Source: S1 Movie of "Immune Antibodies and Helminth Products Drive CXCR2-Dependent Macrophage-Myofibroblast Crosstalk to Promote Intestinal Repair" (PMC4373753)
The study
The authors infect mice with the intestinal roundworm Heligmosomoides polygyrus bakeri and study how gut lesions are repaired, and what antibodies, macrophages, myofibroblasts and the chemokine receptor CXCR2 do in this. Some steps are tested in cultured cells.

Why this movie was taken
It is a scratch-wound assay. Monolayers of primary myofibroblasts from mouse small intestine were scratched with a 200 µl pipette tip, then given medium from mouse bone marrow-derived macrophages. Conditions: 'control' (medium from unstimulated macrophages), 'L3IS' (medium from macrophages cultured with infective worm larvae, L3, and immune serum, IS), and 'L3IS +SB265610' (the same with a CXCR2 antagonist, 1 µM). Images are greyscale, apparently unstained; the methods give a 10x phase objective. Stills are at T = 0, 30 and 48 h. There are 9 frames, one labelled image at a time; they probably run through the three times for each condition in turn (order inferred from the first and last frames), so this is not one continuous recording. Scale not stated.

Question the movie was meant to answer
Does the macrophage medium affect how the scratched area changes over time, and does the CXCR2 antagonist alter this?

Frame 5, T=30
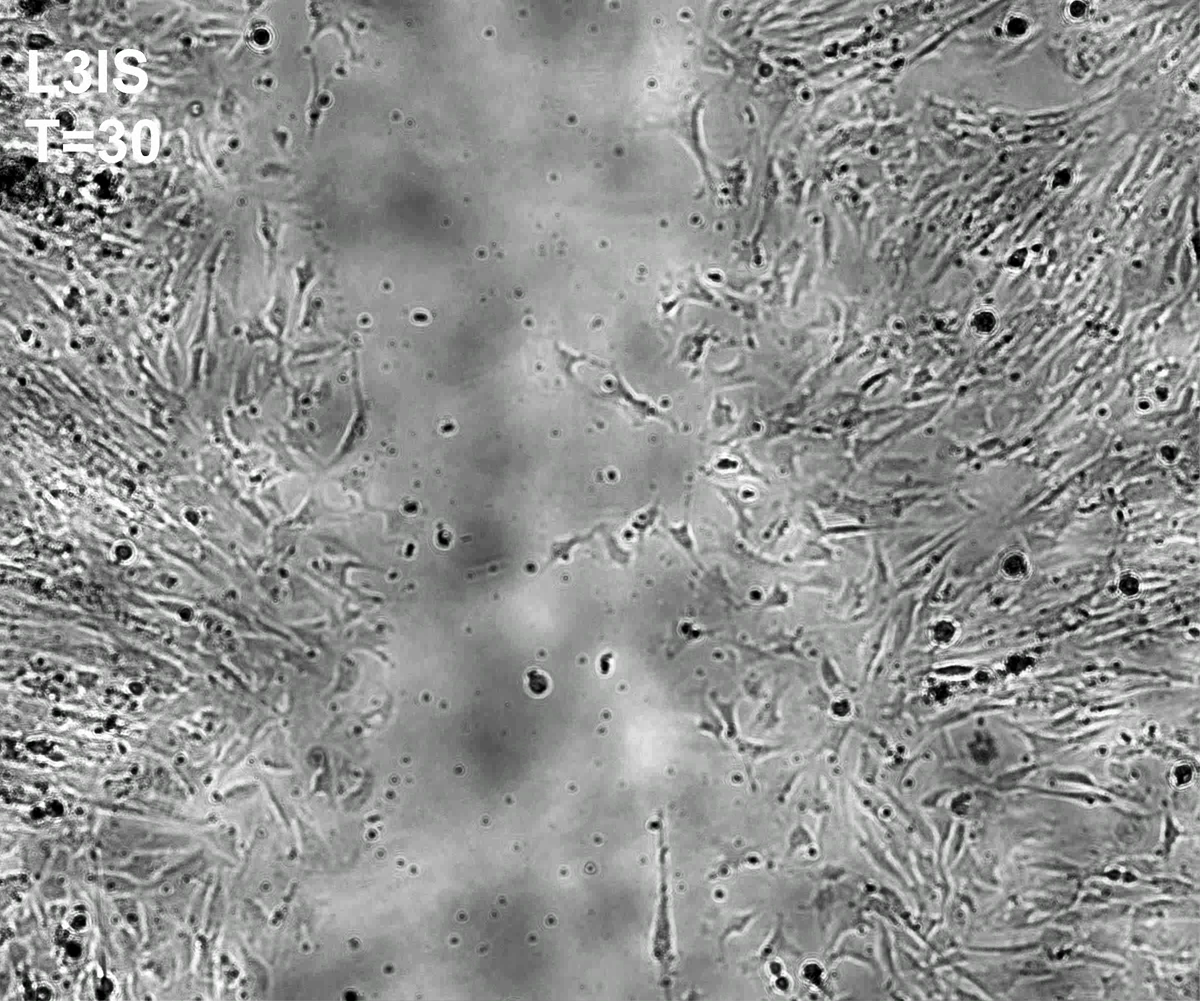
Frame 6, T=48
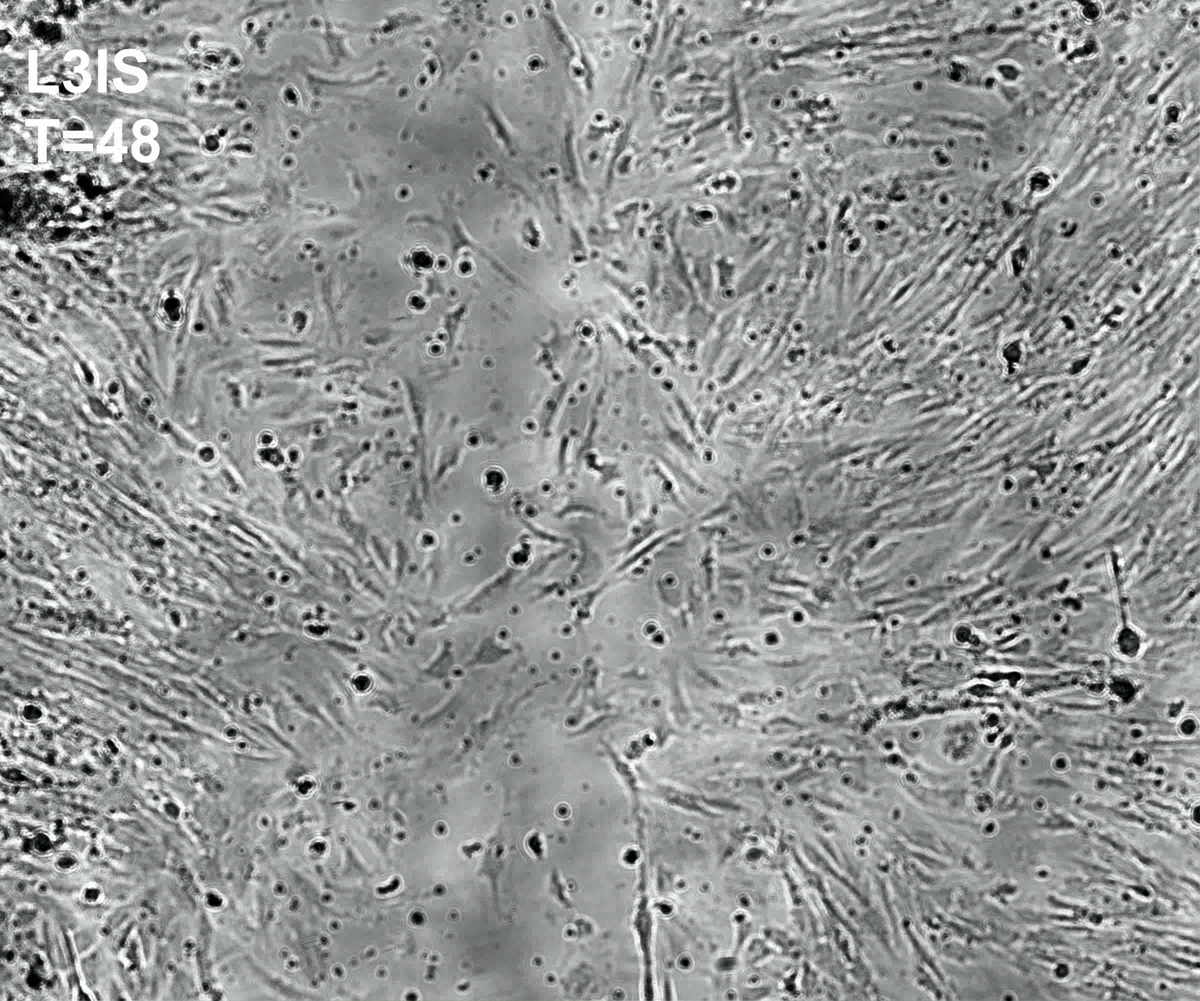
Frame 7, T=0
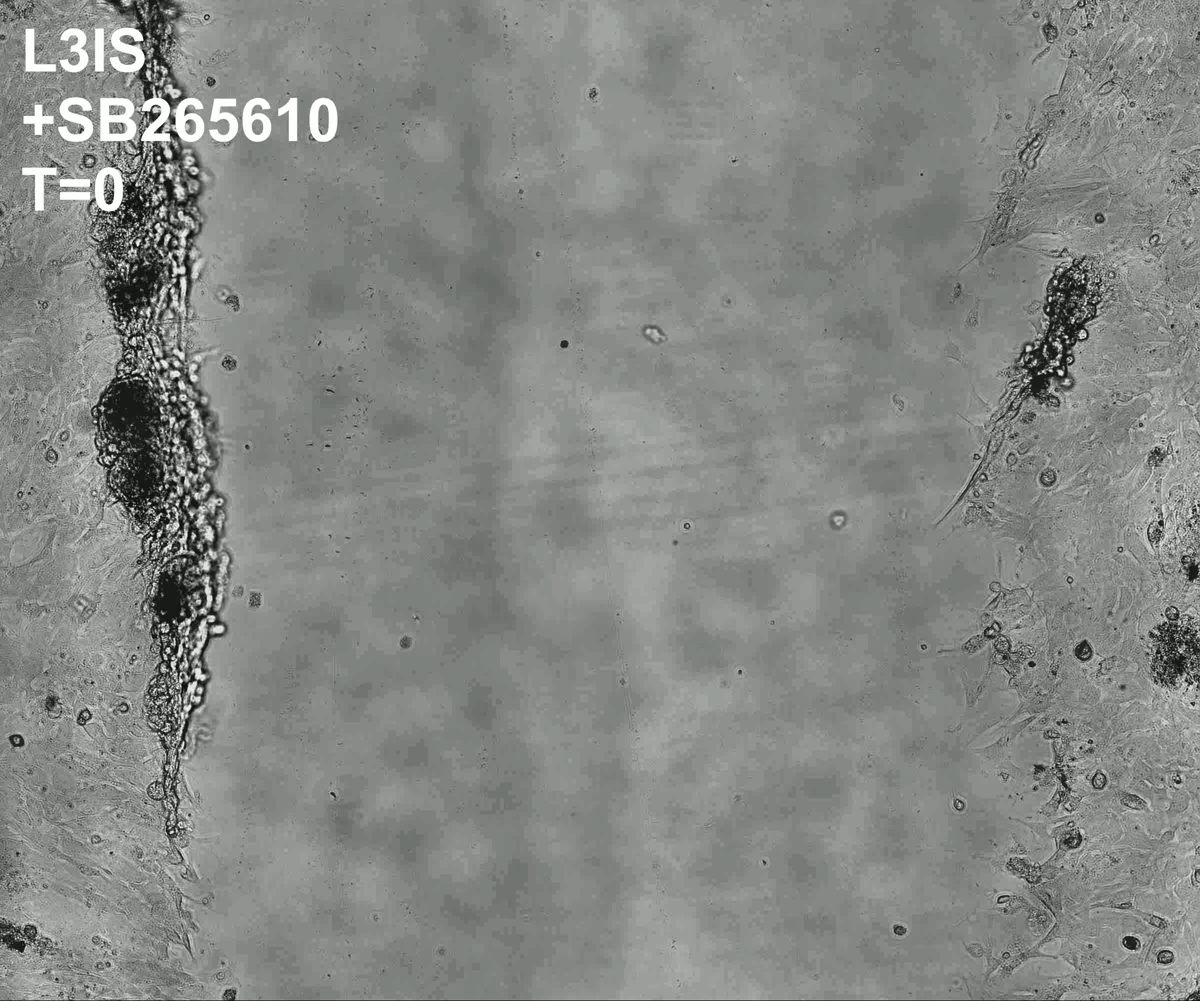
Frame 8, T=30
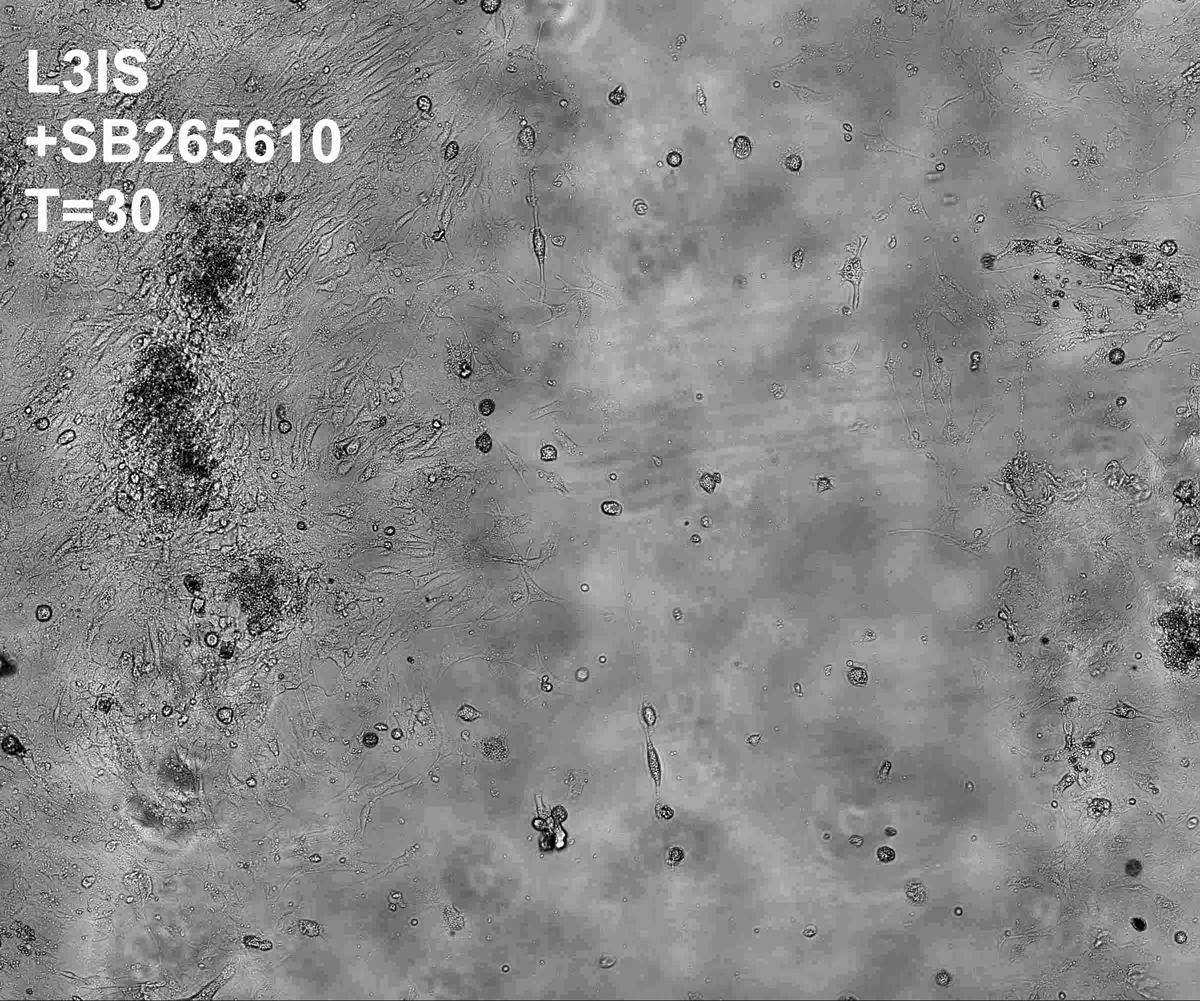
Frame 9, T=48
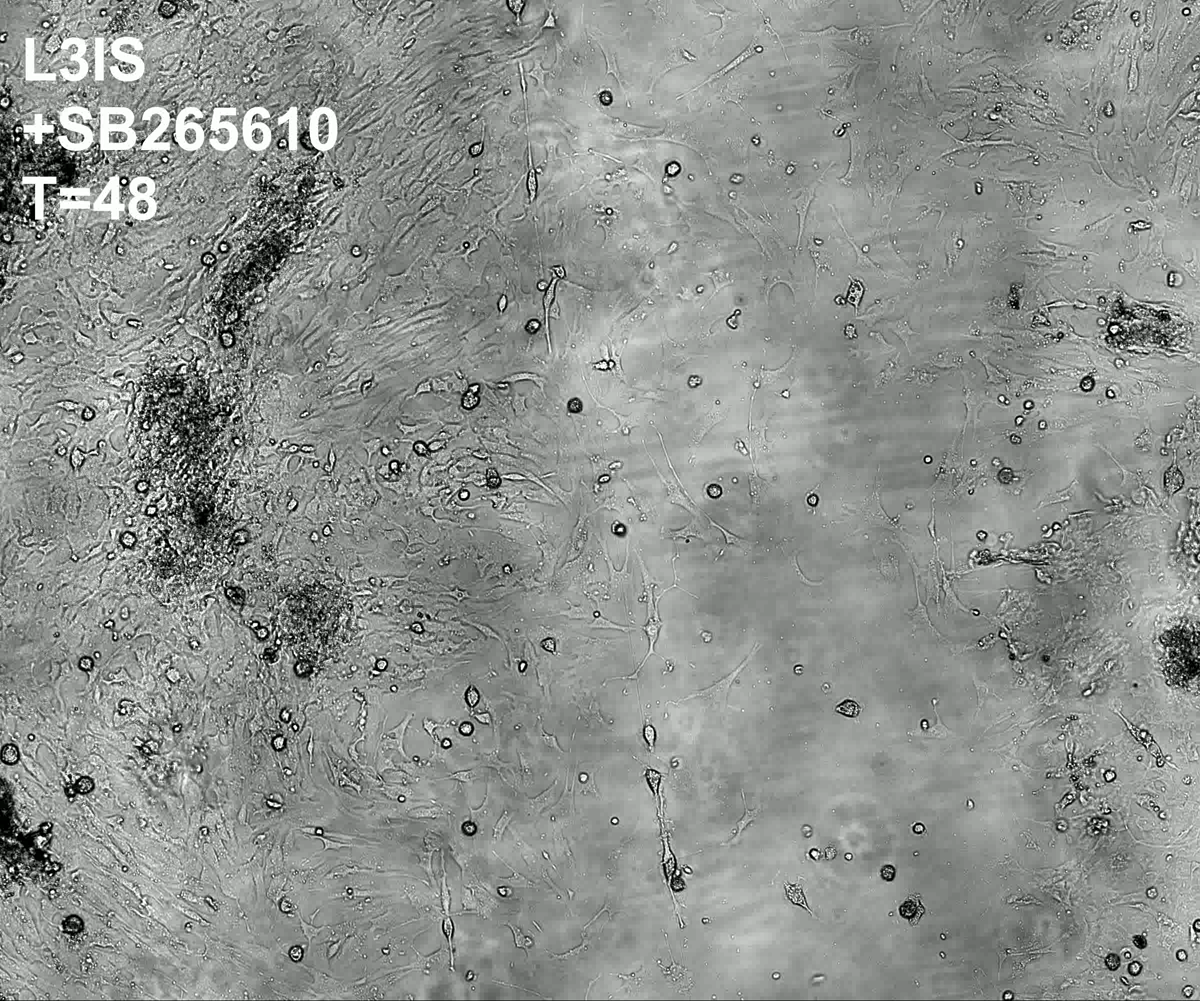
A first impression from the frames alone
Dense clumps are displaced unequally, as if the cell sheet carried them toward the wound. Seen: the three left clumps can be recognised at 0, 30 and 48 h, and each lies progressively nearer the gap. The upper and lower clumps shift about twice as far as the middle one, so the row becomes bowed. A rigid shift of the field cannot change the spacing between clumps. The L3IS clump at its left margin stays almost in place while cells stream past it. Inference: with antagonist, part of the left advance may be bulk translation or stretching of a connected sheet, with the clumps as passive markers, or the clumps may contract toward each other. The notes explain closure mainly by individual crawling, so this would be a second mode. Displacements are judged by eye from stills.

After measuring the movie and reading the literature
Cell clumps shift unequally toward a scratch wound
In one scratched cell layer given the CXCR2 blocker, two smaller clumps of heaped-up cells moved about three times as far toward the bare gap as a larger clump between them, but three still pictures cannot say whether the cell layer carried them or they crawled there themselves.

When a crowded layer of gut myofibroblasts is scratched, scraped cells pile into a ridge. In the one field given stimulated-macrophage medium plus the CXCR2 antagonist, the left ridge holds three dark clumps followed to 30 and 48 h by order, shape and position. Do they move, and what moves them?

They move. The stills were aligned on marks in the plastic, and the three pairwise shifts close on each other, although each peak is weak. A compact clump at the right margin then stays within 1 px horizontally and 5 px vertically, and right-edge debris is stationary from 30 to 48 h. Against this reference 3 of 3 left clumps go gapward: upper about 112 px, lower 120, middle 40. The row bows from 13 to 93 px, whatever the segmentation or window. Upper and lower clumps leave most of their old footprint, so this is more than lopsided spreading; the middle one also spreads. The observation stands. A caution is that clump texture is poorly conserved, and the lower clump's late shift rests on centroids alone.

The cause is unresolved. Carriage by the sheet requires surrounding cells to move with the clumps. I tested this: 0 of 3 surrounding rings match at the clump's own shift, while static debris matches well. Cells may simply rearrange too much in 18 h, so carriage is unsupported, not excluded. Also against it, 0 of 2 right-side clumps went gapward, and shear between neighbouring left clumps is strong. For it, pace is similar in both intervals and dark material appears at the left margin behind the ridge. I put carriage at 0.40, migration by the clumps' own cells at 0.33 and unrolling of the scraped lip at 0.17. Contraction of the clumps toward each other is rejected, since all 3 spacings grow. Medium-driven debris is unlikely. That the larger clump lags is a comparison of three.

Nothing can be claimed about the antagonist. The single L3IS comparison clump is cut by the frame edge, control clumps cannot be followed, and the human movie has no such ridge.

In everything read, the source paper reports remaining wound area and describes migration; every figure showing the assay was opened and none shows clump motion. The nearest opened paper shows fibroblast aggregates moving as groups toward skin wounds; tissue-scale deformation closing 3D fibroblast gaps and aggregate spreading are also known. What is left is one instance in another cell type, and a caution that scraped-up clumps are not fixed landmarks. Dense time-lapse with beads or sparse labels, with and without antagonist, would decide.

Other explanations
(1) Clumps' own cells crawling or spreading, larger clump slower: about 0.33. For: clumps loosen and elongate, middle one expands, no co-moving surround found. Against: upper and lower trailing edges clear most of their old footprint, so spreading alone is insufficient; whole-clump migration remains open.
(2) One-off unrolling of the scraped lip after T0: about 0.17. For: bright heaped ridge at T0, gone by 30 h; with no frames between, it could give most early movement. Against: +19 to +44 px more from 30 to 48 h, though the lower clump's later shift rests on centroids only.
(3) Loose debris pushed by medium changes: about 0.04. Against: right-side debris and compact clump stay put.
(4) Misregistration or mistaken identity: about 0.05. Against: closing registration, static right clump, matching order and y position. For: weak texture match, lower-clump darkness dip.
(5) Clumps contracting toward each other: rejected, 3 of 3 spacings increase over 48 h.

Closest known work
Nearest: PMC7648088 (passages opened): fascia fibroblast aggregates move collectively, each as a group, toward wound centres, N-cadherin dependent, at various speeds. Same: clumps translocating unequally toward a wound. Differs: skin in vivo and explants, live tracking. Left as new: only that scraped-edge clumps in an intestinal myofibroblast scratch assay do something similar, once.
PMC4799373 (passages opened): 3D fibroblast gaps begin closing by contractility-driven whole-tissue deformation, distal cells moving toward the gap; in 2D wounds inhibiting contractility speeds closure. Same: tissue-level movement. Differs: 3D collagen; the 2D result weakens a contraction reading.
PMC11285874 (passages opened): adherent aggregates spread into a monolayer, with bulk flows under confinement. Differs: isolated aggregates, no wound.
PMC7991799 (passages opened): scratch-assay artefacts such as floating debris and detaching cells; no clump carriage found.
PMC3167843 (abstract only): cut epithelial sheet retracts under tension; not fibroblasts.

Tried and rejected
Ring test for co-movement of surrounding cells, 30-48 h: 0 of 3 rings peak at the clump's shift; clump cores gave no unique peak either; positive control 0.69. Local block matching on the left sheet: failed; controls (text label, right debris) worked. Low-threshold segmentation merged the clumps, so hand-placed windows with four weightings were used. Texture front: left front at y 270-620 goes from 251-278 to 536-561 by 30 h and 526-561 at 48 h, but floating cells and focus contaminate it and it saturates lower down; taken at face value it says clumps moved on while the front stalled, which would not favour carriage. L3IS clump: registered x 58.8 to 57.2 by 30 h, but cut by the frame edge and near text; 30-48 h not registrable. Control clumps: good 0-30 h registration (88,44; z 16) but no clump match; 48 h not registrable.

